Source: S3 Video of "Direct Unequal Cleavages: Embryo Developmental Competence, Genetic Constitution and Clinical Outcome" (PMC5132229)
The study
A retrospective analysis of human embryos with two pronuclei, cultured in time-lapse incubators (EmbryoScope) at one clinic. The authors score how cells (blastomeres) divide in the first three cleavages and compare division patterns with later development, chromosomes and transfer outcome.

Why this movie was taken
It is one of three example embryos, each illustrating a division category used in the study. It shows a single embryo in one well of a culture slide (label "Well 1"), without dye or fluorescent marker; grey levels are transmitted red LED light (635 nm). Culture was at 37°C, 5.8% CO2 and 5% O2, with medium changed on day 3. The system recorded seven focal planes every 10 min; which plane is shown is not stated. The printed clock runs from 0.5 to 134.9 h; its zero point is not stated. Distinct frames are about 20 min apart on average (estimated from the clock and frame count). There is no scale bar. Fertilization method and patient details are not given for this embryo.

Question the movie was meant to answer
How do the cells of this embryo divide, when and into how many, and what becomes of the daughter cells as the embryo develops?

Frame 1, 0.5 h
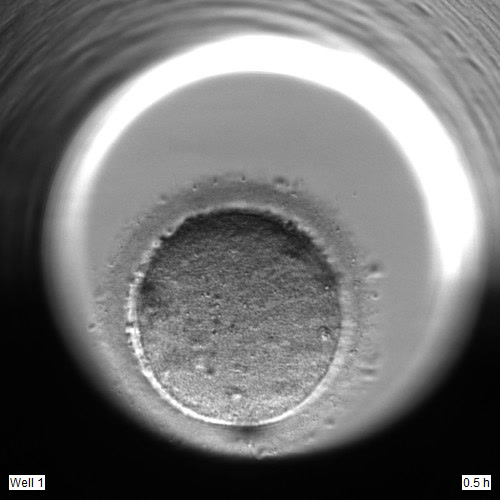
The system is a human egg at the start of development, a single large cell inside the zona pellucida, the glycoprotein shell that will hold its daughter cells together. Normally the sperm triggers calcium waves that release the egg from its meiotic arrest. The egg then extrudes a second polar body, and maternal and paternal chromosomes form two pronuclei. The sperm usually brings the centrioles that help organise the first spindle. Cleavage then splits the stored cytoplasm into smaller blastomeres without growth, run mostly on maternal RNA and protein until the embryo's own genome takes over, in humans around the four- to eight-cell stage. The movie asks whether each division yields two cells or some other number, and whether the daughters go on to compact and form a blastocyst.

At present the cell is undivided. Its cytoplasm is finely granular, with a few small inclusions and no cleavage furrow. I see no pronuclei and no definite polar body, though either could lie outside this focal plane. The cell almost fills the zona, leaving little perivitelline space. This fits an egg soon after insemination or injection, before pronuclei form, but the clock's undefined zero leaves that a probable reading. Small particles on the zona's outer surface are probably cumulus remnants or sperm.

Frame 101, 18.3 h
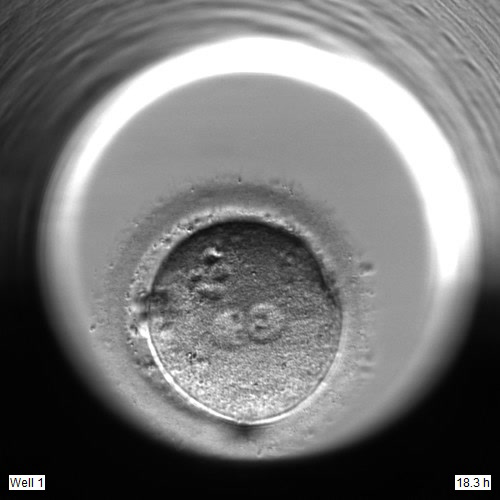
The egg has become a zygote: it has built two pronuclei, one presumably from each parent, and brought them together near the cell's centre. A small body bulges at the cell margin by 3.3 h, probably the second polar body. This supports the earlier reading of an egg just after insemination or injection. A faint pronucleus shows at about 6 h and is distinct by 9.4 h. Two lie side by side by 12.6 h, then enlarge and stay pressed together.

In other human zygotes, sperm-derived microtubules and dynein draw the pronuclei together while DNA replicates inside them. The dark spots within are nucleolar precursor bodies; several now lie toward the shared interface, where chromatin probably gathers too before the first spindle forms.

The cell has also drawn back from parts of the zona, opening some perivitelline space. Coarse inclusions appear away from the pronuclei from about 15 h, perhaps vacuoles or clustered organelles. No furrow has formed.

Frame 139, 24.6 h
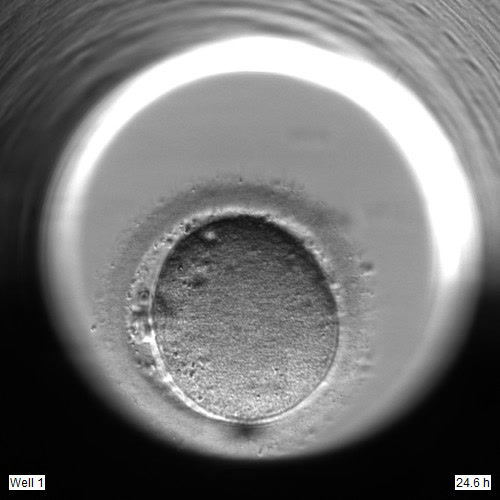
The zygote has entered its first mitosis. Its two pronuclei are still distinct and pressed together at 22.3 h, both are gone one time step later, at 22.6 h, and they remain absent at 24.6 h, leaving evenly granular cytoplasm at the centre. A focus shift could hide them, but their loss together after many hours in view, and for good, makes envelope breakdown far more likely.

Beforehand, the nucleolar precursor bodies stay mostly near the shared interface, in keeping with parental chromatin gathering there. Rising CDK1–cyclin B activity then probably phosphorylates lamins and pore proteins, dismantling both envelopes within about 20 minutes so that microtubules can reach the chromosomes. The cell has now spent about two hours without envelopes and without a furrow. In other human zygotes, spindle assembly is slow and often passes through multipolar stages, and failure to resolve these can yield more than two daughters. No spindle is resolved here.

The coarse inclusions become less conspicuous, and those left lie nearer the cortex, perhaps displaced as the cytoplasm reorganises. No furrow has formed, so the cell is probably building its spindle or aligning chromosomes.

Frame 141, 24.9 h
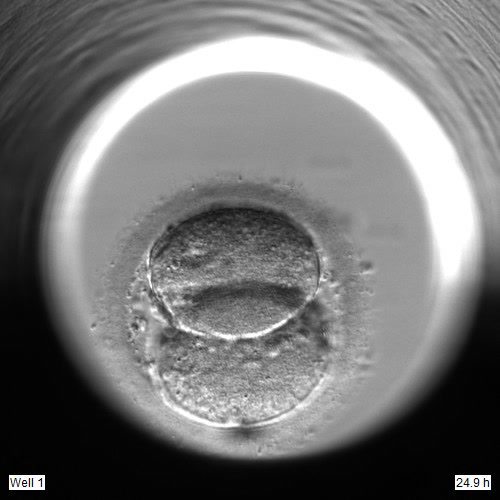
The zygote has completed, or nearly completed, its first cleavage: within about 20 minutes one cell has become two large blastomeres of roughly similar size. They overlap along the line of sight, so the dark arc inside one is probably its sister's margin seen through it, not a third cell. A small hidden cell can't be excluded, but this looks like a division into two.

Beneath this, a RhoA-driven actomyosin ring, positioned by the anaphase spindle, probably pinched the cortex inward. Whether a midbody bridge still joins the daughters is not resolved, and no new nuclei are visible, so their envelopes may still be re-forming.

This speed suggests that the cell at 24.6 h was already in anaphase, later than I proposed; it was slightly elongated along the axis on which the daughters then separated. The pronuclei were last seen at 22.3 h, so breakdown to cleavage took at most about 2.6 h. A tiny rounded body in the cleft could be a polar body or fragment, but most of the cytoplasm went to the two daughters.

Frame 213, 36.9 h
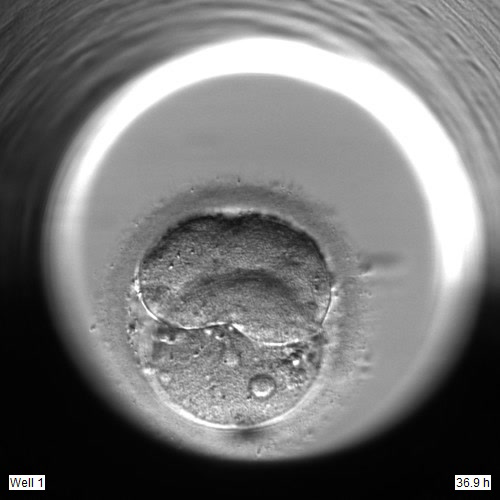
The embryo has spent about 12 hours as two cells, and one blastomere is now starting the second cleavage ahead of its sister. This cell stays rounded at 34.9 h, then widens gradually. Between 36.6 and 36.9 h it becomes notched opposite its middle, deeply on the sister side and faintly on the zona side. This is probably a contractile furrow closing between two sets of separating chromosomes, roughly at right angles to the first cleavage plane. Two lobes suggest two daughters, but a third out of focus can't be excluded.

The long pause fits a complete cycle with DNA replication, as in other human two-cell embryos. A cluster of small round structures near this cell's centre is visible until 34.9 h and gone by 35.3 h, about 1.6 to 2 hours before the furrow. The zygote lost its pronuclei a similar time before it cleaved, so these were probably nuclear, either nucleolar bodies within one nucleus or several small nuclei, and their loss probably marks envelope breakdown. Vesicles remain possible.

The sister has no furrow. From about 28.9 h it gains rounded inclusions, one large and sharply rimmed by 36.9 h, probably a vacuole. If it is instead a nucleus, possibly one of several, this sister has not yet entered mitosis.

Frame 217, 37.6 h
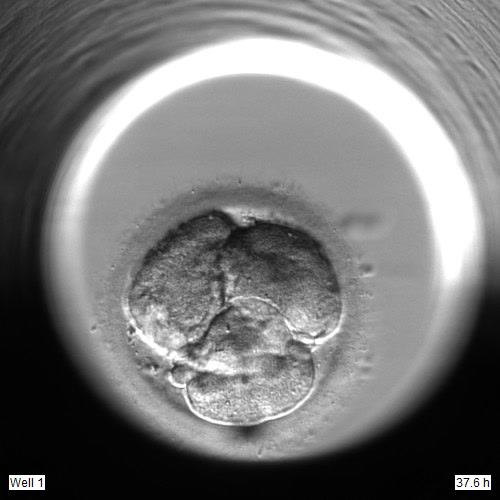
The second cleavage has now spread to both blastomeres, probably giving a four-cell embryo. The leading cell's furrow has cut through by 37.3 h, leaving two broad daughters of similar size side by side. Its sister is a single mass at 37.3 h but shows two lobes by 37.6 h, one wedged between its cousins and one on the far side. A transverse margin separates these lobes, though complete abscission is not resolved. The two divisions are roughly crosswise, as in the tetrahedral packing of other four-cell embryos, but overlap could hide an extra cell.

A lag of about 20 minutes suggests that the two cell cycles stayed closely matched. The sister was therefore probably already in mitosis at 36.9 h, making its rimmed inclusion, gone by 37.6 h, more likely a vacuole than an intact nucleus.

Small rounded bodies lie at the lineages' shared edge, probably cytoplasmic fragments shed during cortical contraction, although one could be a polar body.

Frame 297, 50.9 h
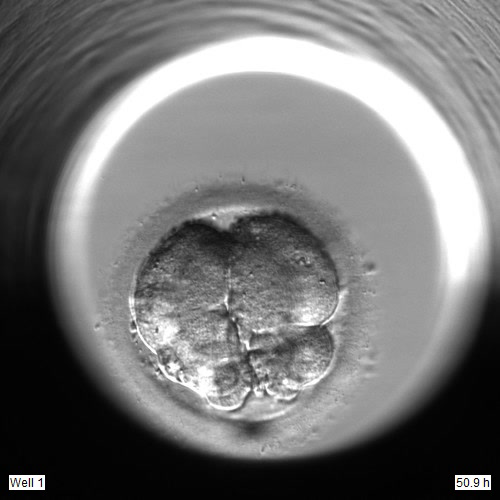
The embryo has rested about 11 hours in interphase and is now entering its third cleavage, starting in the lineage that divided second. From 39.6 to 48.9 h the blastomeres flatten against one another along straight contacts, probably as E-cadherin adhesion spreads and cortical tension relaxes. By 48.9 h these contacts bend and loosen slightly, perhaps from early mitotic rounding.

The late lineage's outline is still smooth at 50.3 h but broken into several unequal parts at 50.6 h. By 50.9 h these include a rounded cell beside one cousin, a smaller body with a ring-like inclusion, and small fragments, with probably another cell overlapping the other cousin. The two cousins show no certain furrow.

The two lobes of 37.6 h became a single outline by 39.6 h, most likely because the sisters came to lie stacked along the line of sight. A transverse band persists across the outline until 50.3 h, as a hidden sister's margin would. The outline is also only about as large as one cousin, whereas a cell holding the whole lineage should be about twice that volume. Four cells therefore remain the best count, and a regressed furrow is less likely. Parts of such unequal size could come from two overlapping divisions with blebbing, or from one cell dividing into three; fragments complicate the count.

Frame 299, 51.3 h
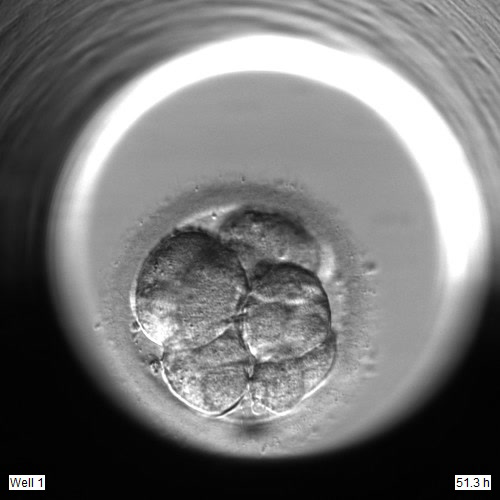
The third cleavage has reached the lineage that divided first: between 50.9 and 51.3 h one of the two large cousins splits into two. One daughter stays sharp and rounded beside the undivided cousin, while the other lies behind it against the zona, partly out of focus. An anaphase spindle tilted out of the viewing plane would explain this stacking. The bright band across the sharp daughter is probably its sister's margin seen through it, not another furrow.

The other cousin is still whole but has become rounder, perhaps because mitotic actomyosin tension is rising, or simply because its neighbours moved.

In the late lineage, lobed and unequal parts have resolved into two smoother cells of similar width. The small body with the ring-like inclusion at 50.9 h was therefore probably a cortical lobe or bleb, since reabsorbed, or a cell now hidden behind these two. At least five blastomeres are visible. The two late cells are too small to hold half the egg's cytoplasm, since each is about the size expected of one-eighth of the egg or less. Darker patches with sharp edges cross both, as if another cell lay underneath. The late lineage has therefore probably made more than two cells, with the rest out of focus. Whether it made four, or more through a three-way division, can't be told.

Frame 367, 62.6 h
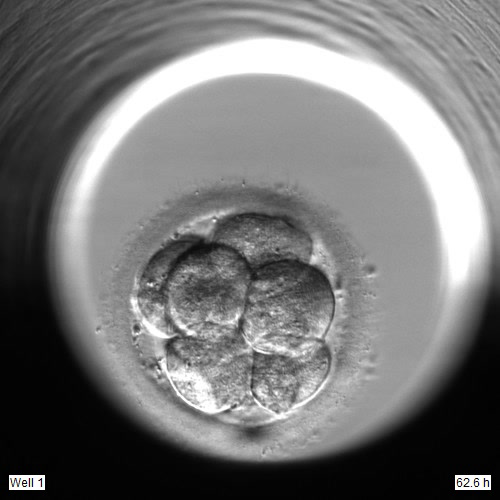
The third cleavage reaches the last large cousin, and the embryo then settles into a quiet interphase. This blastomere is still whole at 53.0 h but is two rounded daughters by 53.3 h, one in front and the other partly behind it against the zona. Its spindle was therefore probably tilted out of the viewing plane, as in its sister. It divided about 2 h after that sister, a far wider lag than at the second cleavage. Its rounding at 51.3 h was thus either slow mitotic entry or only a response to its neighbours.

A curved line across the front daughter at 55.0 h is gone by 57.0 h, so it was more likely a neighbour's margin than a lasting furrow.

Six blastomeres are now visible. The late lineage still shows only two, but treated as spheres they hold only about an eighth of the egg's volume. Two of the other lineage's four daughters hold more than that between them. The late lineage should hold about as much as the other, so more cells of similar size are probably hidden behind it, bringing the embryo to about eight. This argues against a regressed furrow. No further division is seen from 57.0 to 62.6 h. Cells remain individually outlined, so compaction has not begun.

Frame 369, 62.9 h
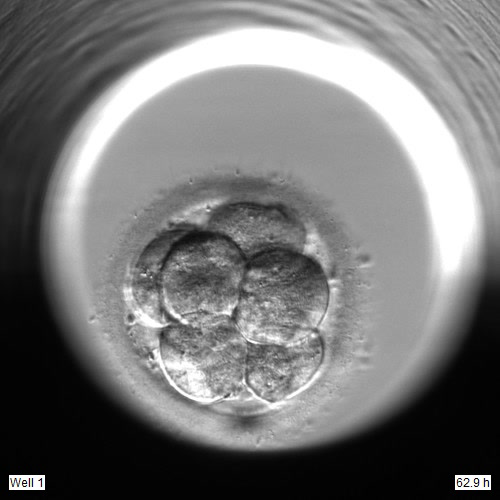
The embryo stays in interphase with the same six visible blastomeres, each keeping its shape and its neighbours, and none shows a furrow or new mitotic rounding. The zona, cells and small fragments have shifted together with the well wall, so this is movement of the slide, not of the embryo. Handling around the day 3 medium change could explain it, though the clock's undefined zero leaves that a guess. The embryo has not visibly turned within its well.

The blastomeres show no immediate shrinkage, swelling or blebbing, so any disturbance caused no obvious osmotic or cortical stress. Their contact angles remain sharp and their outlines separate. Cortical tension therefore probably still outweighs the spread of E-cadherin contacts, and compaction has not begun. In other human embryos it usually follows at about the eight- to sixteen-cell stage, after major genome activation. The count of six is unchanged, and hidden cells remain possible.

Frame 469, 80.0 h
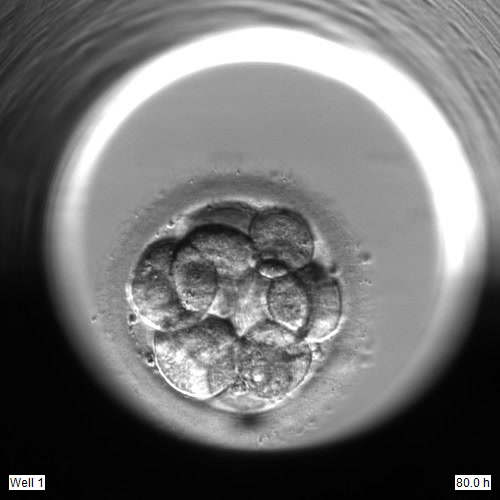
The embryo has ended a long interphase and begun another cleavage round. Through 78.0 h the same six blastomeres remain recognisable, gradually overlapping more as they slide and settle; the curved lines and lens-shaped patches are mostly neighbours' margins seen through one another. A pale crescent beneath the late lineage from about 70 h is probably the edge of a hidden cell. Between 78.0 and 78.4 h the large blastomere at one side is replaced by two smaller overlapping profiles. In the same 20 minutes its neighbour against the zona gives a rounded cell and a faint crescent. These two are the sisters born at 51.3 h, so both have divided in step. I count at least eight cells, and more are probably hidden.

These sisters waited about 27 h, more than twice the earlier cycles. Embryonic genome activation, with new gap phases and checkpoints, could slow the cycle, but delayed DNA replication or repair could too. That the sisters still divided together suggests that the delay was inherited with their cytoplasm or set by a shared timer. The other four visible blastomeres show no clear division, so synchrony between families is loosening. Cells remain separately outlined and a central gap has opened between them, so compaction has not begun; mitotic rounding may be loosening contacts further.

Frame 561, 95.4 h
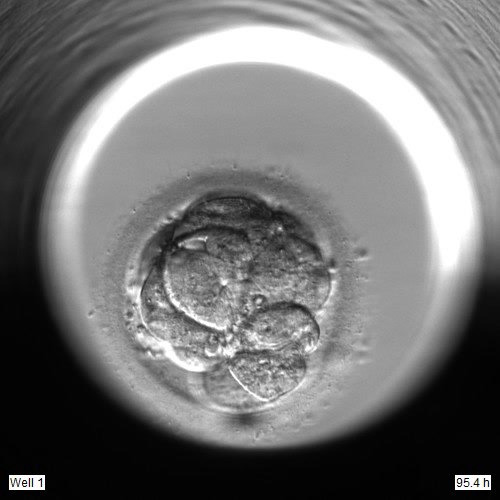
The embryo finishes this cleavage round, compacts into a morula, then partly loosens. The front daughter of the other cousin has divided by 83.0 h, the larger visible late-lineage cell between 83.4 and 83.7 h, and the zona-side sister of the first probably by 85.7 h; I count at least nine cells. The central gap closes as cells come together. Boundaries blur by 87.7 h, and by 88.4 h most cells form one mass, smoother by 90.0 h.

E-cadherin adhesion and, as shown in other human embryos, cortical actomyosin contraction probably drive this, drawing cells together and establishing inner and outer positions. One granular, angular cell is left outside beside the zona at 88.4 h. It sits where the smaller late-lineage cell had stayed, without a clear furrow, so the excluded cell is probably that one or a relative overlapping it. A paler rounded profile beside it may be another. Weak adhesion or contractility could exclude them. Chromosome errors are possible but untested here; cells excluded from other human blastocysts often lacked chromosomes, in patterns pointing to abnormal mitoses (PMC5575028).

By 95.4 h several outlines have returned, including a large rounded cell and an oval cell bulging near the excluded one. This could be mitotic rounding or partial decompaction. A small bright gap beside the large cell might be early fluid, but no blastocoel is established.

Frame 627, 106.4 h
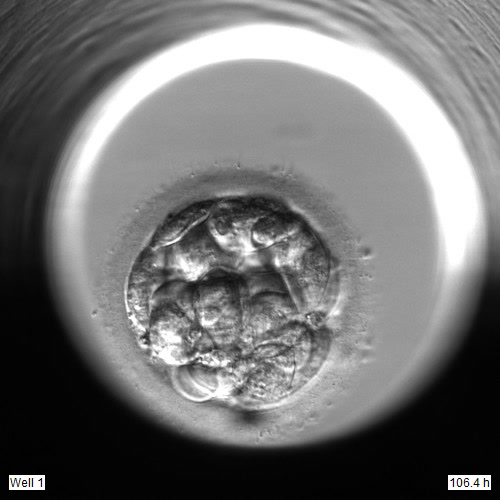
The embryo recompacts, increases its visible cell number and begins to cavitate. First one cell breaks out: at 96.4–96.7 h it rounds into a sharp sphere on the face of the mass, then flattens back in by about 98 h. Mitotic rounding, which raises cortical tension and weakens adhesion, would explain this, although no furrow is seen. By 99.0 h the central cells share one broad, smooth outline, so the loosening was temporary. From 100.7 to 102.7 h that mass resolves into many smaller cells. Some had probably divided, although returning boundaries also reveal cells already there, and overlap prevents a reliable count.

Bright spaces open between cells at 104.7 h and widen by 106.4 h, while outer cells flatten along the zona. Outer cells are probably becoming trophectoderm: tight junctions seal them, Na⁺/K⁺-ATPase drives ions inward, and water follows, partly through aquaporins. The spaces look like an early blastocoel, perhaps still several pockets; no distinct inner cell mass is identifiable. The small gap at 95.4 h had gone by 99.0 h, so it was not a lasting cavity.

The granular excluded cell stays outside through 104.7 h; at 106.4 h its border is unclear, so incorporation is unproven. Pale rounded bodies beside the zona are probably excluded cells or fragments.

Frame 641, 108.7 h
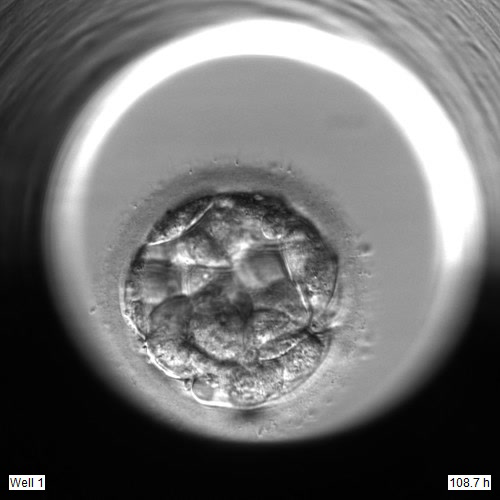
The embryo is inflating an early blastocoel. Clear spaces widen steadily between the cells, and the outer cells stretch into thinner plates with long, taut inner edges. Two pockets remain visible, apparently separated by a narrow bridge of cells, so the cavity may not yet be one lumen. Continued ion pumping and water entry behind tightening junctions probably drive this. In mouse embryos, small fluid pockets coarsen into one as pressure moves fluid into the largest; the same may be beginning here.

Three domed cells that bulged into the cavity at 106.4 h sink back and blend into a broader mass by 108.7 h. This could be an emerging inner cell mass, but trophectoderm seen face-on could look similar, and no lineage marker is present.

The embryo widens slightly against the zona and closes most of the remaining perivitelline space. The pale rounded body there becomes much smaller in outline, probably because it is squeezed, though it may also have lost fluid or shifted focus. Granular cells now flatten nearby, but the excluded cell's fate remains unresolved.

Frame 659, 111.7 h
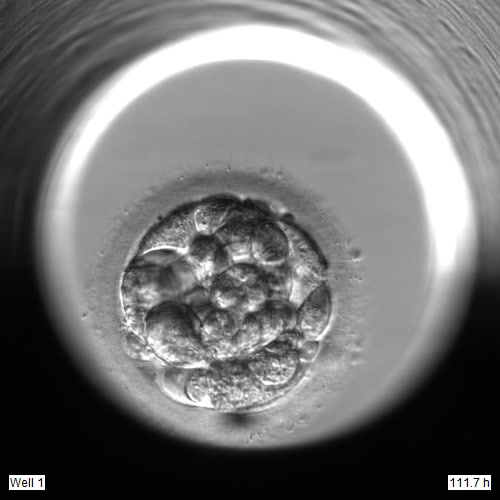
The embryo partly collapses its early blastocoel and then begins to refill it. The larger pocket narrows by 109.4 h and is almost gone by 109.7 h, as the stretched outer cells lose their taut inner edges and thicken. Fluid probably escaped through a leak in the tight junctions, perhaps where a dividing cell loosened the seal or actomyosin tension pulled cells apart. No rupture is visible. The pocket on the opposite side persists throughout, so the two were probably not one freely connected lumen.

Spaces reopen from 110.7 h and flank a cluster of rounded central cells by 111.7 h, suggesting that the seal is recovering and ion pumping is drawing water in again. The cluster could be inner cells or domed trophectoderm seen face-on; some may have divided, but no cleavage is clear.

As the embryo retracts, the pale body rounds out again, so its earlier shrinkage was mostly squeezing. Granular cells now lie beside the zona, outside the main mass's smooth margin, which favours continued exclusion over incorporation.

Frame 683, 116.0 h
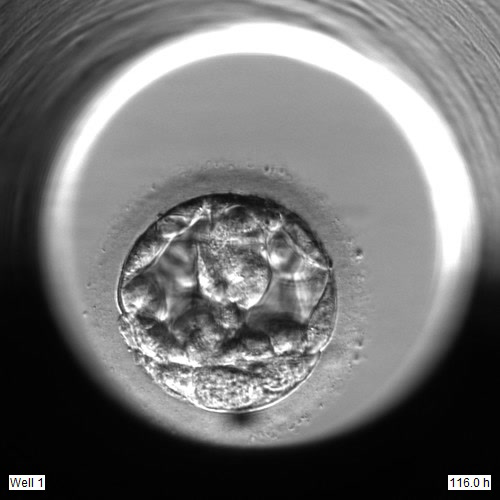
The embryo collapses a second time, then refills its blastocoel further and shapes a likely inner cell mass. One pocket shrinks by 113.4 h while the other stays open. By 113.7 h both are reduced and the whole embryo has drawn back from the zona beside the granular cells, so fluid was probably lost through a brief junctional leak, perhaps aided by actomyosin contraction. Both spaces widen again from 114.4 h through 116.0 h, which suggests that the seal recovered and ion-driven water entry resumed.

Outer cells stretch into thin, straight-edged plates, as expected of trophectoderm under pressure. Loosely lobed central cells gather by 116.0 h into a smoother mass, attached opposite the granular cells and projecting into the fluid. Adhesion probably holds this candidate inner cell mass together. The flanking spaces may now be one lumen wrapping around it, so my separate-pockets reading may no longer apply.

The granular cells stay outside the embryo's smooth margin and are flattened against the zona as it expands, strengthening the case for exclusion. The pale body is still round at 113.7 h, but at 114.0–114.4 h it turns small and angular while the space around it is still open. By 114.7 h coarse granular material lies in its place. It therefore probably burst or shrivelled rather than being squeezed.

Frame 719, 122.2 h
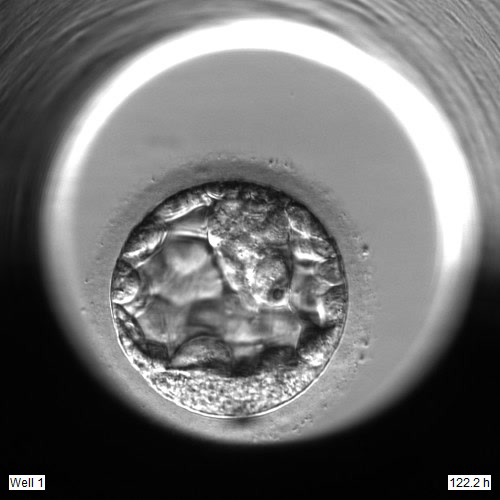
The embryo becomes an expanding blastocyst, with most of its growth in the last 80 minutes. Until 120.6 h its diameter changes by only a few percent. Around 118.9 h the outer cells thicken and the granular cells bulge, probably from a small fluid loss. A sharper one follows: between 120.6 and 120.9 h the embryo shrinks about 6% in width, or some 18% in volume if near-spherical. It pulls back from the zona at both sides as the cavity narrows, then regains its size by 121.6 h. Trophectoderm junctions probably leaked and resealed. By 122.2 h the embryo is about 8% wider than before this dip and the zona appears thinner, so water entry now probably outpaces leakage and pressure stretches the shell.

The candidate inner cell mass stays attached at the same place throughout, narrows from about 116.7 h, then becomes a smoother, compact mass from 120.2 h. That persistence strengthens its identity. At 122.2 h fluid separates its tip from the opposite wall, supporting one lumen wrapping around it. A dark round inclusion near the tip could be a vacuole or an apoptotic body.

Many small trophectoderm cells now line the cavity, some with polygonal outlines face-on. The granular cells remain excluded, pressed into a crescent without clear internal borders; compression could explain this, but so could degeneration.

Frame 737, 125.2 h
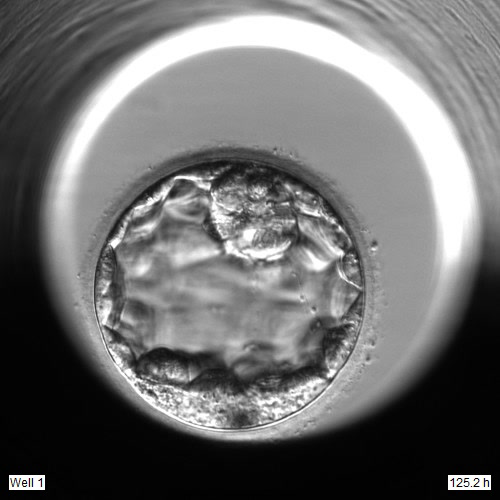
The blastocyst keeps expanding, gaining about 14% in diameter, or nearly half again in volume if it is roughly spherical. Growth is broken once: between 123.2 and 123.6 h the embryo narrows by about 3 to 4%, losing roughly a tenth of its volume, then regains that width by 124.2 h and grows steadily. A small, quickly mended leak or a contraction of the trophectoderm would explain this. Otherwise the seal holds pressure while ion pumping draws in water. The outer cells flatten further, and the zona thins to a fine line.

The candidate inner cell mass shortens from a deep tongue into a compact dome at the same attachment site. Its adhesive cells probably round up together as the spreading wall draws its base outward. A rounded cell stands out at its tip at 123.2 h but blends in by 123.6 h, as the embryo contracts, through division, adhesion or a focus change. The dark inclusion is no longer distinct, leaving its identity open.

Several trophectoderm cells beside the granular crescent dome into the cavity at 123.2 h. Some later flatten, so mitotic rounding is possible, but no furrow is resolved. The granular cells remain excluded, and there is no hatching.

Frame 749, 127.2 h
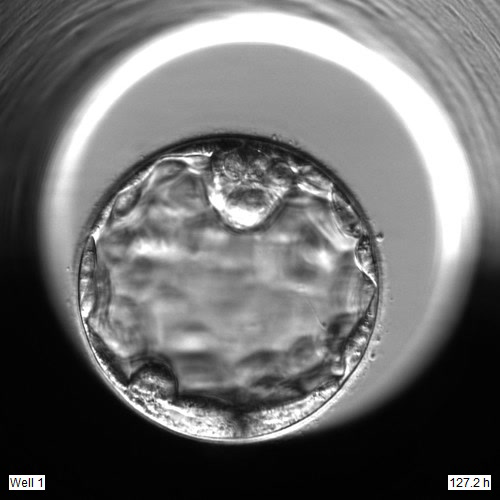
The blastocyst keeps inflating without a visible pause, widening by about 12%, or roughly 40% in volume if near-spherical. The trophectoderm seal therefore still holds while ion pumping draws in water, and the outer cells and zona stretch thinner. One cell beside the granular crescent stays domed throughout while its neighbours flatten. That persistence makes mitotic rounding less likely for this cell.

The candidate inner cell mass moves outward with its attached wall and changes from a lobed clump to a smoother, slightly smaller dome. A small lobe protrudes from its side at 126.6 h but is no longer distinct by 126.9 h, perhaps a bleb or a cell rejoining the mass.

Beads strung across the cavity give way to a fine thread by 126.9 h. This may be a cytoplasmic string, a cell extension seen in other human blastocysts that sometimes carries vesicles; its ends are unresolved.

Expansion squeezes the excluded cells into a thinner crescent, still outside the trophectoderm. Hatching has not begun.

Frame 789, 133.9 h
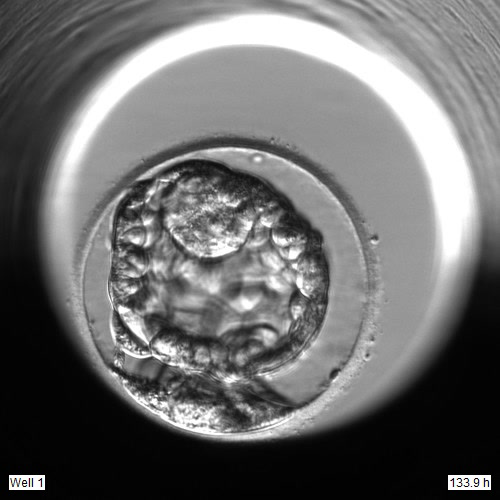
The blastocyst holds near its maximum size for about six hours, then collapses more deeply than in any earlier episode. From 127.2 to 133.6 h its diameter changes by only a few percent, so water entry probably roughly balanced leakage and zona resistance. The embryo still fills the zona at 133.6 h, but by 133.9 h it is nearly 30% narrower, having lost some 60% of its volume if near-spherical within about 20 minutes. Trophectoderm junctions probably gave way suddenly under tension, perhaps aided by actomyosin contraction, releasing fluid into the reopened perivitelline space; the trigger is not visible.

Relieved of stretch, trophectoderm cells thicken into a cobbled wall around a smaller but persistent cavity. The candidate inner cell mass stays attached and rounds up. The zona recoils and thickens only partly, with no visible breach or hatching.

The granular cells stay against the zona, confirming exclusion, although strands still tether them to the embryo. The domed cell beside them had flattened by 129.3 h, weakening my case against mitotic rounding.

